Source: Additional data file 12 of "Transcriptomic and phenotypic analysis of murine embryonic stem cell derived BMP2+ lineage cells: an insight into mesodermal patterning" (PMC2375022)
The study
The authors engineered mouse CGR8 embryonic stem cells so that the BMP2 promoter drives both puromycin resistance and the green protein EGFP. They let the cells differentiate as embryoid bodies (EBs, balls of differentiating cells), kept BMP2-expressing (BMP2+) cells with 3 µg/ml puromycin from day 4 to day 7, and studied their gene expression and the cell types they can form.

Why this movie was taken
It is part of a test of whether BMP2+ cells can form heart muscle cells. Selected day-7 cells were made into a single-cell suspension and re-aggregated in hanging drops as secondary EBs. This clip was taken "with green filter"; a companion clip was taken without it. EGFP (green) reports BMP2 promoter activity; the yellow view is probably transmitted light. Single panel. The exact age of these EBs, frame interval and scale are not given.

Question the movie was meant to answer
Do secondary EBs made from BMP2+ cells show any heart-muscle-like activity, and if so, where and how strongly?

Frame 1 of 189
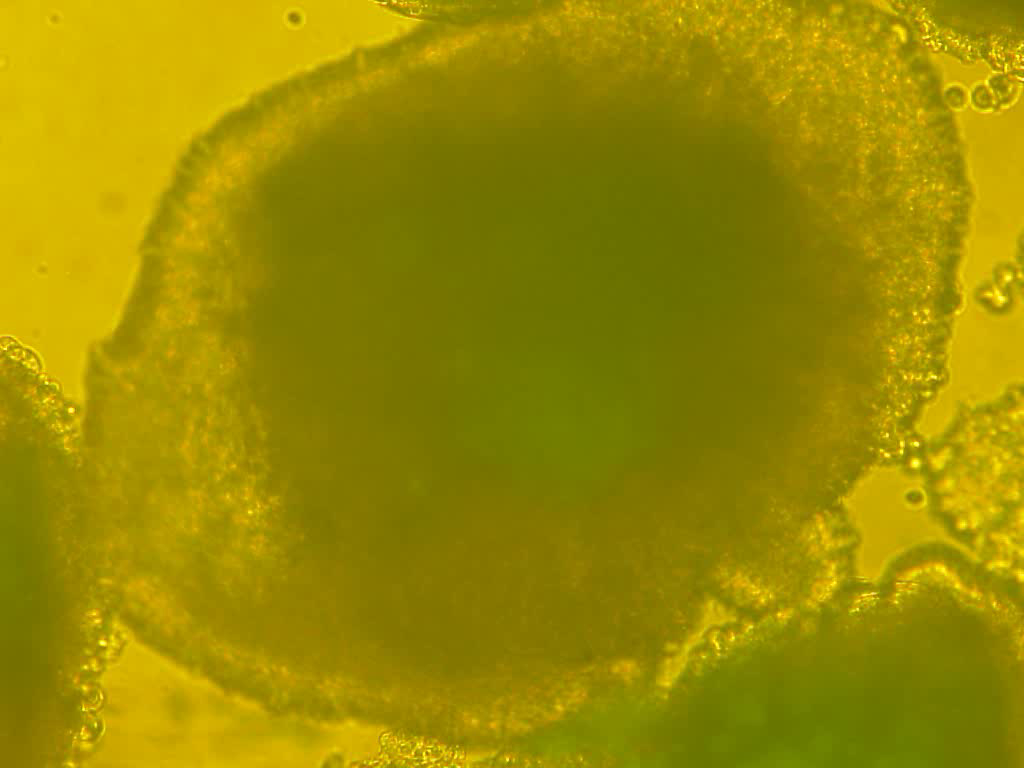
The large body is a secondary embryoid body, a ball of re-aggregated descendants of cells selected for an active BMP2 promoter. In such aggregates, cells re-adhere through cadherins, sort, and signal to one another; BMP2 is itself a secreted signal that helps push mesoderm toward a cardiac fate. If cardiomyocytes form, their calcium cycling drives sarcomere shortening and gap junctions spread excitation, so a patch should twitch repeatedly and drag passive neighbours with it. The movie tests for that motion, and the EGFP view asks whether BMP2 promoter activity persists in the same bodies.

At this moment the aggregate is compact and cohesive: a thick core blocks most transmitted light, and a thinner, more translucent zone of cells surrounds it, bounded by a well-defined edge that may be an epithelium-like layer. EGFP is faint and diffuse, with a weak patch deep in the core, whereas the body pressed against its lower flank glows more strongly, so promoter activity probably differs between bodies, although thickness and focus also affect the signal. Rounded cells cling to some margins, perhaps shed or never incorporated. A single frame cannot reveal contraction; rhythmic, local displacement of the rim or core would be the evidence, and touching neighbours could be pulled passively.

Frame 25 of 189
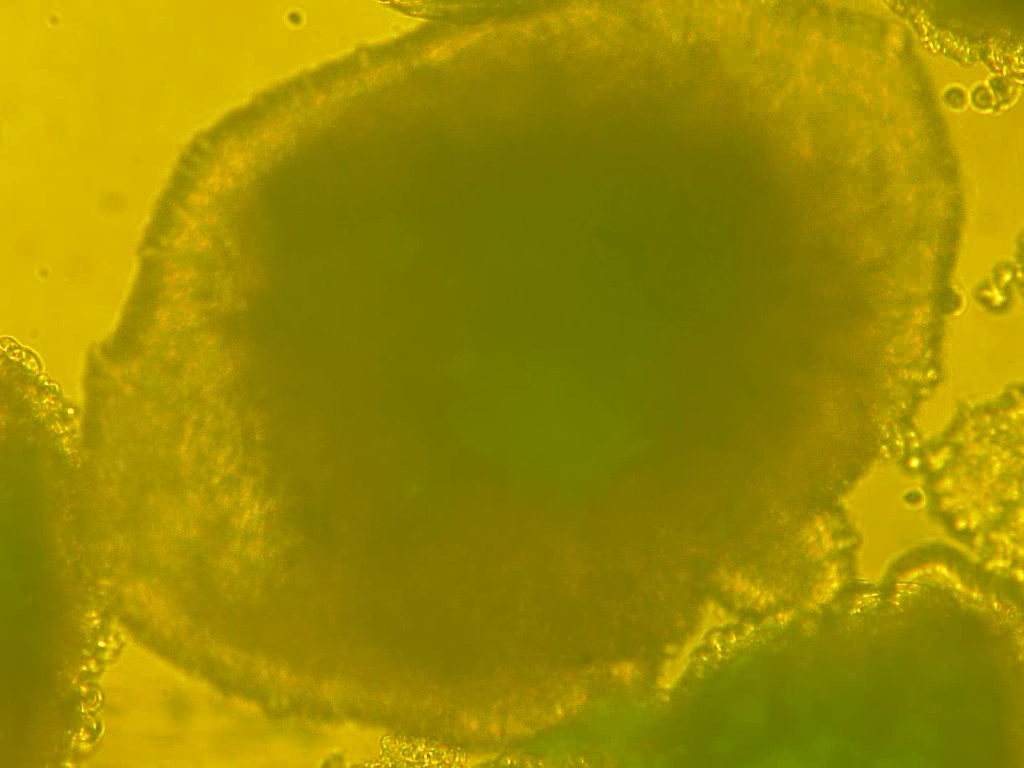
The secondary embryoid body is beating. Its flank facing the loose cells is pulled inward and recoils about nine times by this frame, roughly once every three frames, and frame 25 catches one of the pulls. Each moves the rim by a little under 1% of the body's width. The grainy cells of that margin blur as it shortens, probably because tissue also moves in depth, while the detached cells outside stay sharp and fixed, which argues against drift or refocusing.

The opposite flank is not still. It is drawn toward the core by a smaller amount at the same rate, but about one frame before each pull of the active flank. Two regions therefore move in sequence, so the opposite side is not simply dragged along.

Repeated pull and recoil fits cardiomyocytes whose calcium transients drive sarcomere shortening, with gap junctions probably linking them and elastic tissue restoring shape. Slow crawling or compaction would not reverse like this. The force-generating cells may lie deeper than the margin.

EGFP stays steady, and its weak core patch does not coincide with the moving margin; motion therefore does not show that the contracting cells still have an active BMP2 promoter.

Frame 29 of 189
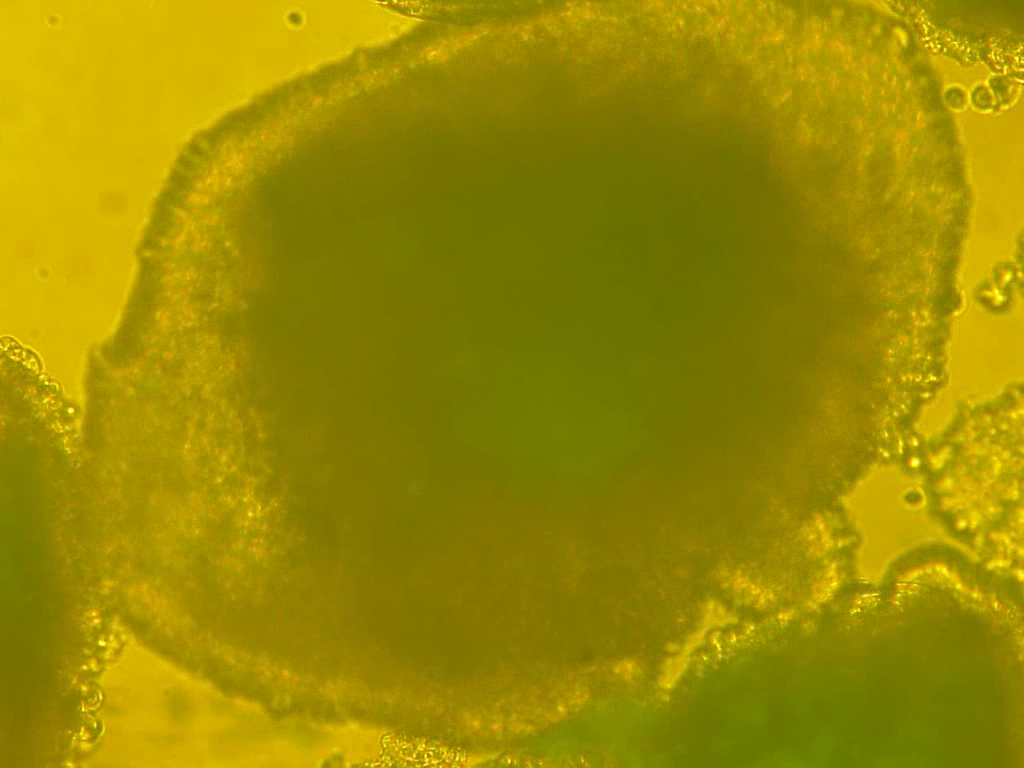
The beating region completes one full cycle and is partway through the next. The active margin starts drawn in, recoils most of the way by frame 26 and slightly further by 27, is pulled in again by 28, and is relaxing once more at 29. The two shortened postures nearly match, as do the two recoiling ones, so the contraction is stereotyped, as expected if coupled cardiomyocytes fire together under a regular pacemaker.

Shortening fits within one frame step, whereas recoil spreads over about two. This would suit fast calcium release followed by slower calcium reuptake and elastic recovery, though sparse sampling could hide beats or distort this asymmetry.

The opposite flank takes its turn at 27, drawn toward the core while the active flank rests, and lets go as the active flank pulls at 28. This alternation probably reflects either a second contractile group firing earlier or deeper muscle that shifts tissue from one side to the other.

A rounded cell on the active rim hardly moves as the rim retracts behind it, so it is probably only loosely attached; detached cells also stay put. The adjacent edge of the core shifts with the pull. EGFP brightness does not change with the beat.

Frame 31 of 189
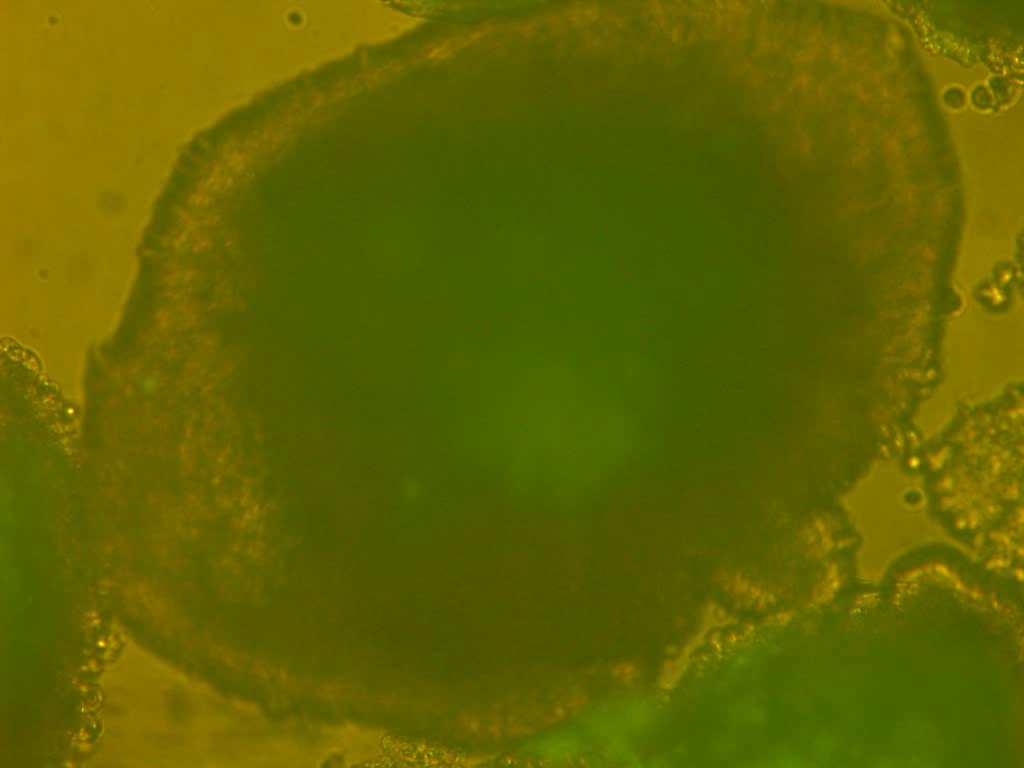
The embryoid body completes another beat: the active flank recoils almost fully by frame 30, then is drawn in again at 31, leaving the rounded rim cell protruding as the tissue retracts behind it, while the detached cells stay put. The opposite flank is drawn toward the core at 30 and moves back out as the active flank pulls at 31, repeating the alternation seen at 27 and 28. Strong pulls at 25, 28 and 31 are evenly spaced, which supports regular pacing of coupled cardiomyocytes, probably by spontaneously depolarising cells among them. Beats between frames could still be missed, so the true rate is unknown.

EGFP now stands out more clearly because the transmitted light dims, not because the BMP2 promoter switches on; new EGFP could not accumulate this fast. The weaker background shows diffuse EGFP across much of the core, a brighter deep patch and a few small spots, including one near the opposite flank. BMP2 reporter-positive cells, or EGFP persisting in their descendants, are therefore more widespread than the single patch noted earlier. The beating margin has no distinct EGFP focus, although deeper contractile cells could lie within the glowing core.

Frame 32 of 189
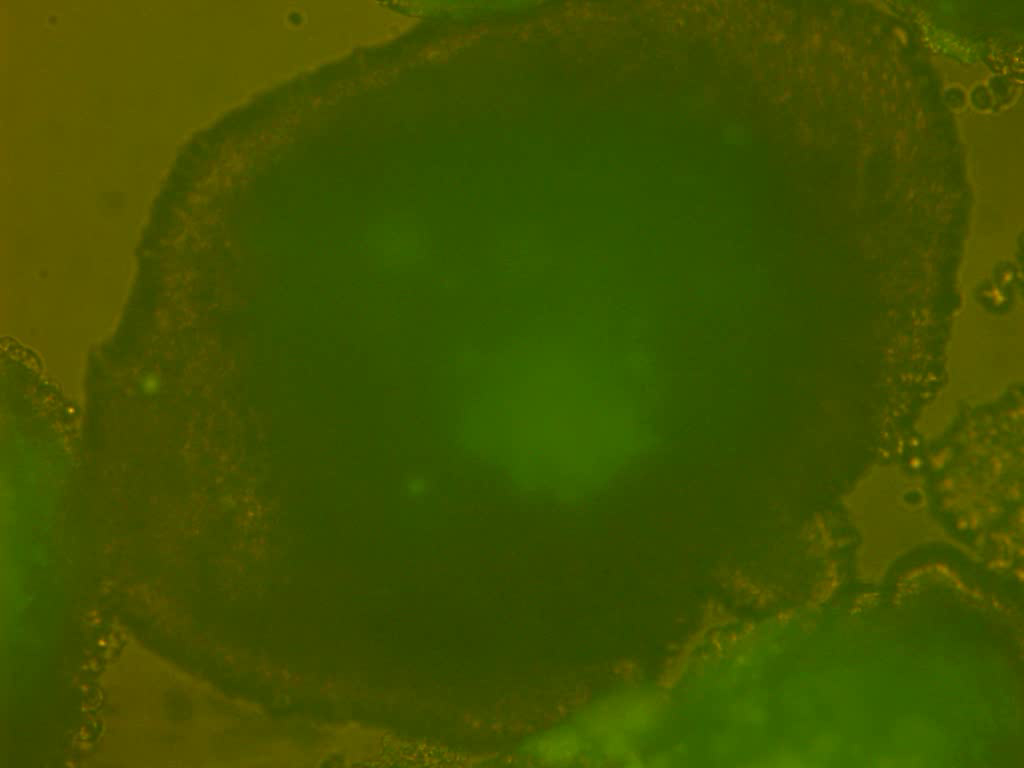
The embryoid body is relaxing from the beat seen at frame 31. Its active flank has moved back outward and its grainy cells are resolved again, while the detached cells beside it have not moved. This repeats the pull and recoil of earlier beats, as expected if cardiomyocytes clear their cytosolic calcium, sarcomeres release and stretched tissue springs back. The opposite flank, already released by 31, stays in its outward position with only a slight further shift, so in this phase of the cycle neither side is being pulled. The rounded cell that stood out from the contracted rim merges with it again because the rim returns to meet it.

Transmitted light has dimmed further, unmasking EGFP rather than reporting new promoter activity. The deep patch is now a distinct domain, suggesting a cluster of reporter-positive cells, with isolated bright spots elsewhere. Neighbouring bodies also glow, some more strongly. The recoiling margin remains comparatively weak, so beating strength and visible EGFP do not match here.

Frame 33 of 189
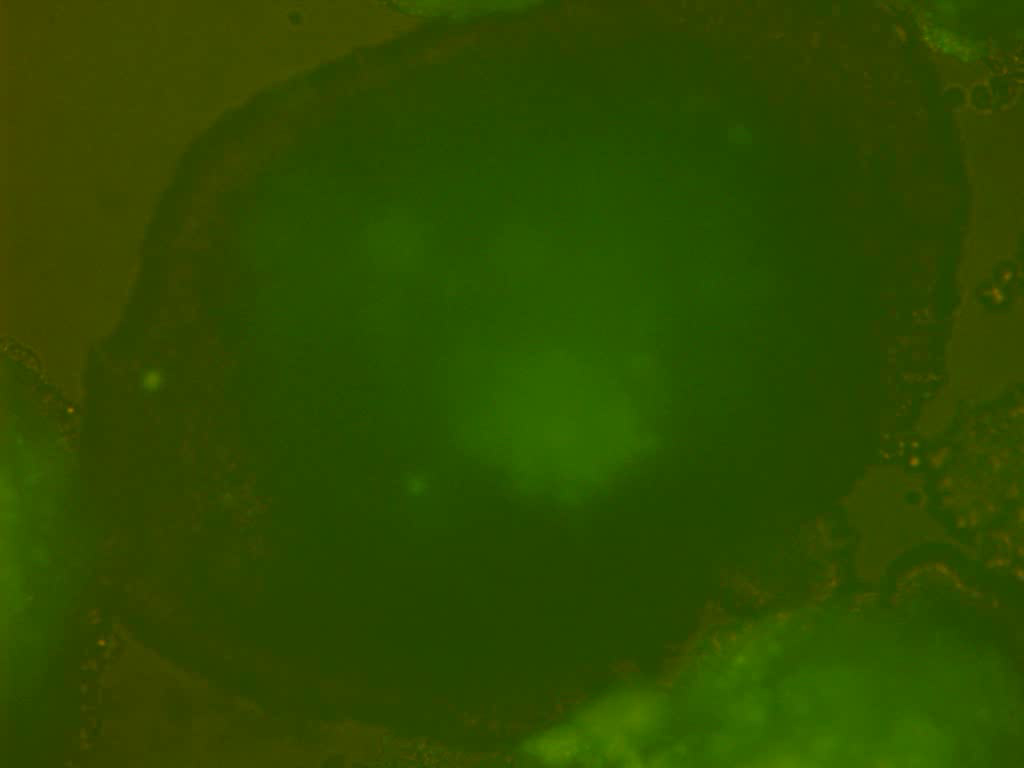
The embryoid body has reached the phase in which its opposite flank contracts or is drawn in while the active flank rests. The active flank keeps the recoiled outline it reached at frame 32, with no new inward pull, whereas the lone EGFP-positive cell in the opposite flank jumps toward the core and upper rim by about 0.5% of the body's width. The same flank was drawn in at 27 and 30, so this is a regular part of the cycle. Because the active flank is slack, it cannot be doing the pulling; a separate contractile group near the opposite flank, or deeper muscle, is more likely. If the three-frame spacing holds, the active flank should pull at frame 34.

Transmitted light dims again, so the apparent gain in EGFP is unmasking rather than promoter activation. A weak EGFP-positive spot inside the active side now stands out and sits slightly farther outward, probably carried by the last of the recoil. The deep domain holds its position. The body against the lower flank shows uneven, patchy EGFP, suggesting that reporter level varies among its cells, though depth and focus also contribute.

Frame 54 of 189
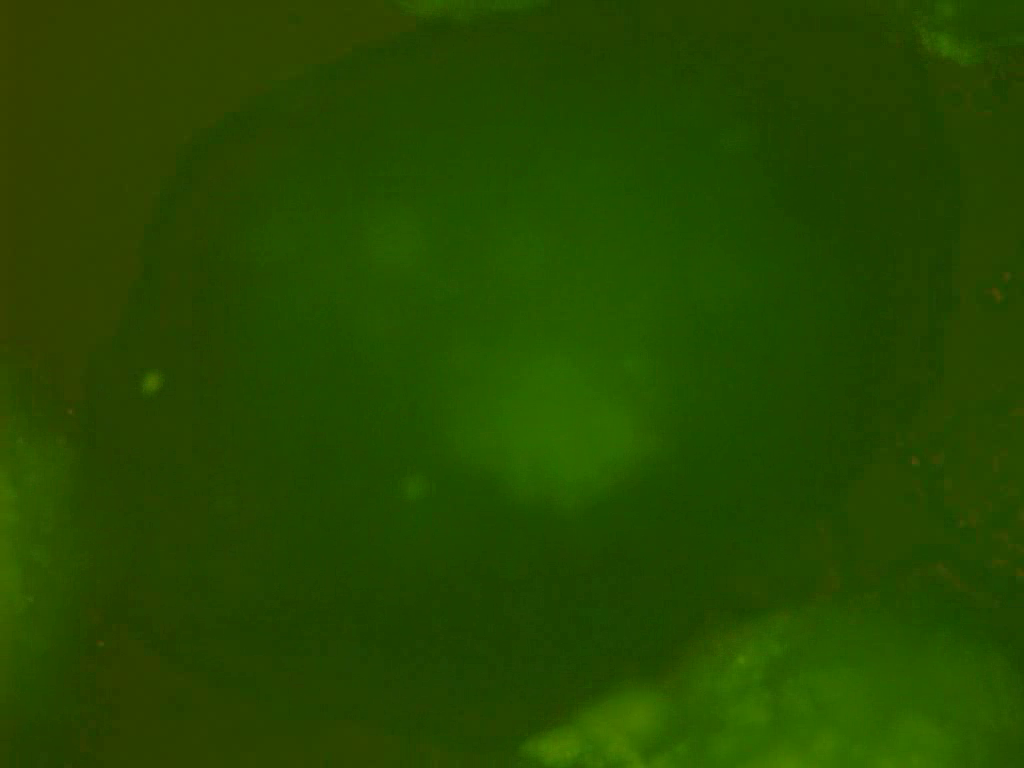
The embryoid body keeps beating through the dim period, and its reporter-positive cells now reveal the motion. With the transmitted light almost gone, the weak EGFP spot on the active side is pulled toward the core at 34, as predicted, then at 37, 40, 43 and 46, and on to a pull at 54, about eight beats at just under three frames each. A spot in the lower core follows each pull, and the deep domain shifts with it by less than half as far. The lone bright cell in the opposite flank moves on its own schedule: it jumps toward the upper rim at 33, 36, 39, 42 and so on, one frame before each active pull, when the deep domain and lower-core spot are still. Two regions therefore pull in turn, probably separate or sequentially excited groups of cardiomyocytes.

Reporter level does not change. EGFP comes from a diffuse core, the deep domain and a few spots; the domain neither grows nor brightens, as expected for a stable protein, and shows no beat-linked flicker. Reporter-positive cells probably lie mostly inside, although the thick core adds out-of-focus signal. The neighbouring body below is brighter and patchy, and its own spots barely move, so it does not obviously beat.

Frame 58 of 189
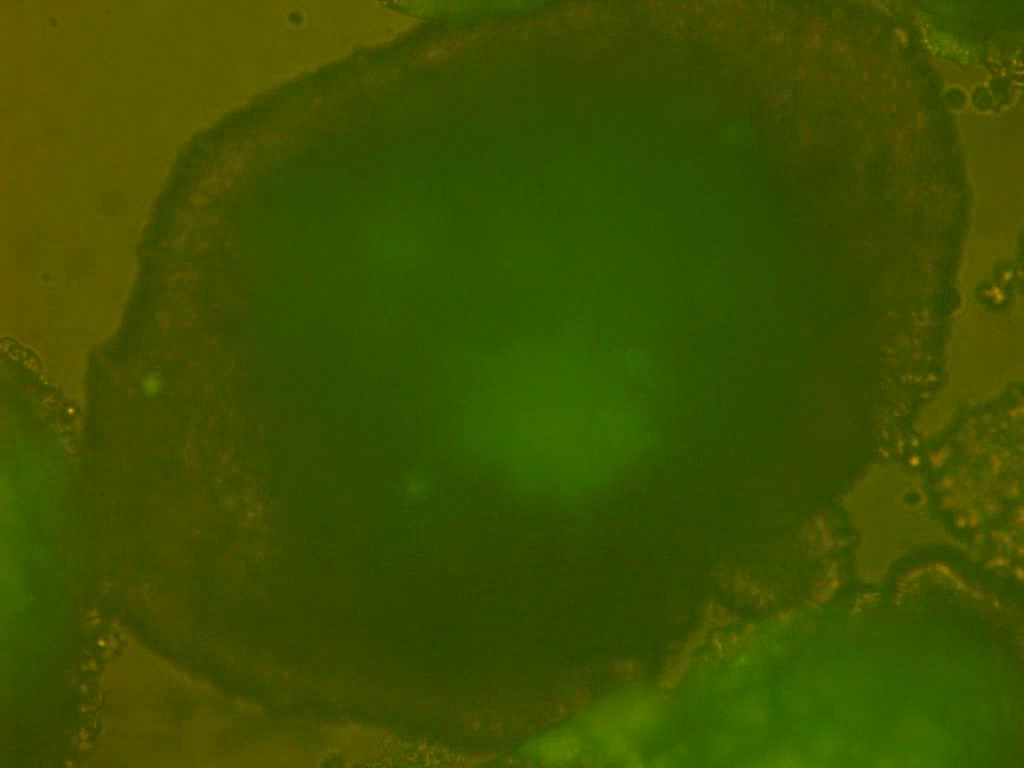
The embryoid body is still beating at the same pace as the light returns. The active flank, drawn in at 54, recoils through 55 and 56, is pulled in again at 57 and has begun to relax by 58, where its grainy cells are clearer. The weak EGFP spot inside that flank blurs at 54 and 57 and sharpens between them, supporting a beat at each.

The three-frame spacing therefore recurs, but these pulls fall one frame early on the exact series projected from 25, 28 and 31. The beats between them were continuous, so the true period was slightly under three frames there; a small drift in pacemaker rate would look the same.

In the opposite flank, the lone EGFP-positive cell jumps toward the upper rim at 56, while the active flank is relaxed, and has dropped back by 57 when that flank pulls. This keeps the order seen throughout: opposite side first, active side one frame later. Excitation may reach the two regions at different times, although the movie reports motion, not voltage or calcium. The deep EGFP domain keeps its shape; its lower contrast reflects brighter transmitted light, not lost promoter activity.

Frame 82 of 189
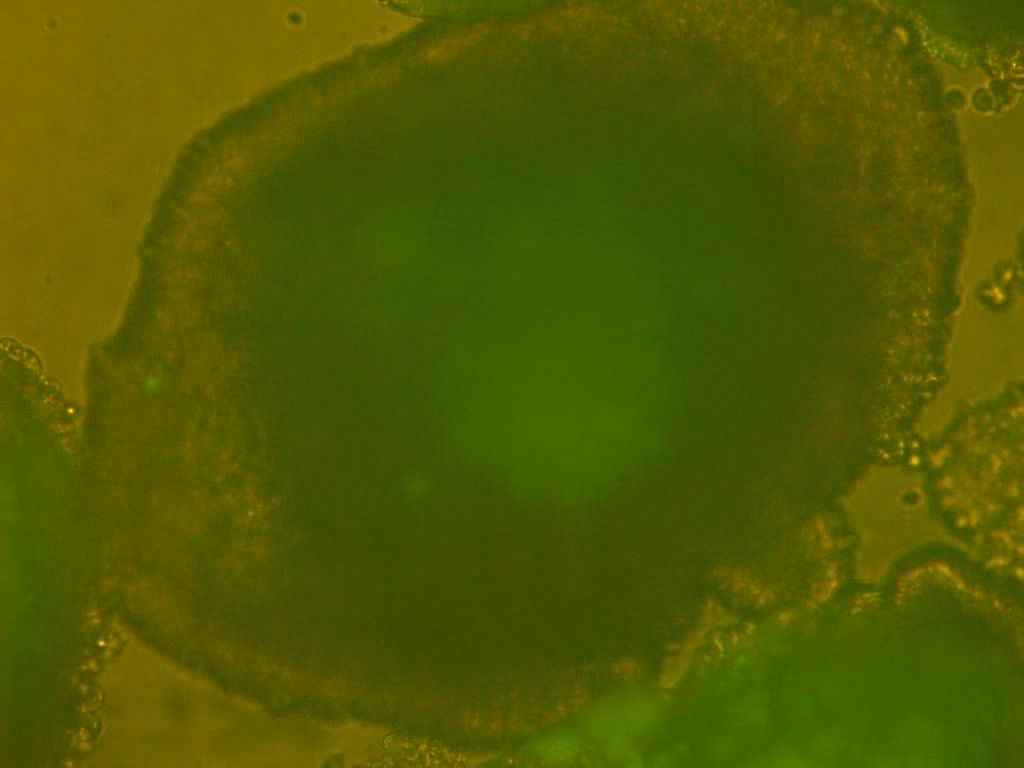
The embryoid body keeps beating around a stable resting shape. The active flank is pulled in at 60, 63 and every third frame to 78, then between 80 and 81, and at 82 it is recovering, with its grainy cells resolved. The timing is close to three frames throughout, with the last pull arriving slightly early, so the period is a little under three frames or the pacemaker drifts slightly.

The lone EGFP-positive cell in the opposite flank makes a reversible jump toward the upper rim once in every beat, at 59, 62, 65 and on through 74, 77 and 80, each time a frame before the active flank pulls, while loose cells and debris outside stay put. It moves by about 0.5% of the body's width. Such a fixed lead suggests that the two flanks are driven by one rhythm with a delay, as expected if slow or winding conduction links two contractile patches; the cell itself may only be carried by its neighbours.

The deep EGFP domain and a fainter patch in the core toward the opposite flank keep their brightness pattern; their lower contrast follows rising transmitted light, giving no evidence that BMP2 promoter activity has fallen.

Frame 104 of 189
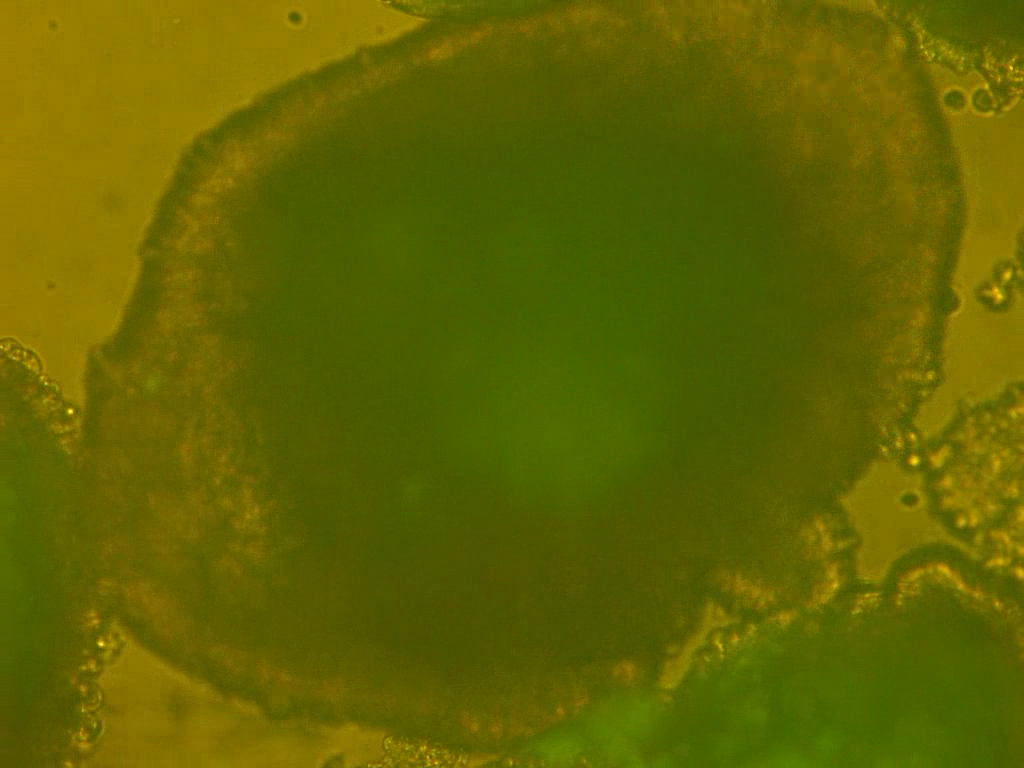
The embryoid body is still contracting, and frame 104 catches a strong beat. The active flank has been pulled in about once every three frames since 82, including 86, 89, 92, 95, 98 and 101, and recovers between pulls, with its grainy cells resolved at 97 and 100. It is therefore beating rather than slowly compacting, as expected for cardiomyocytes that repeatedly shorten and relax. At 93 the flank is on its way back from the pull at 92.

The rounded cell on the active rim stands out again as the tissue retracts behind it, as expected if it is loosely attached.

The lone EGFP-positive cell in the opposite flank jumps toward the upper rim at 100 and 103, then returns as the active flank pulls at 104. It therefore looks much the same at 82 and 104, because in both views the opposite flank has already let go. The one-frame lead of the opposite flank persists. The deep EGFP domain keeps its shape, its lower contrast again matching brighter transmitted light.

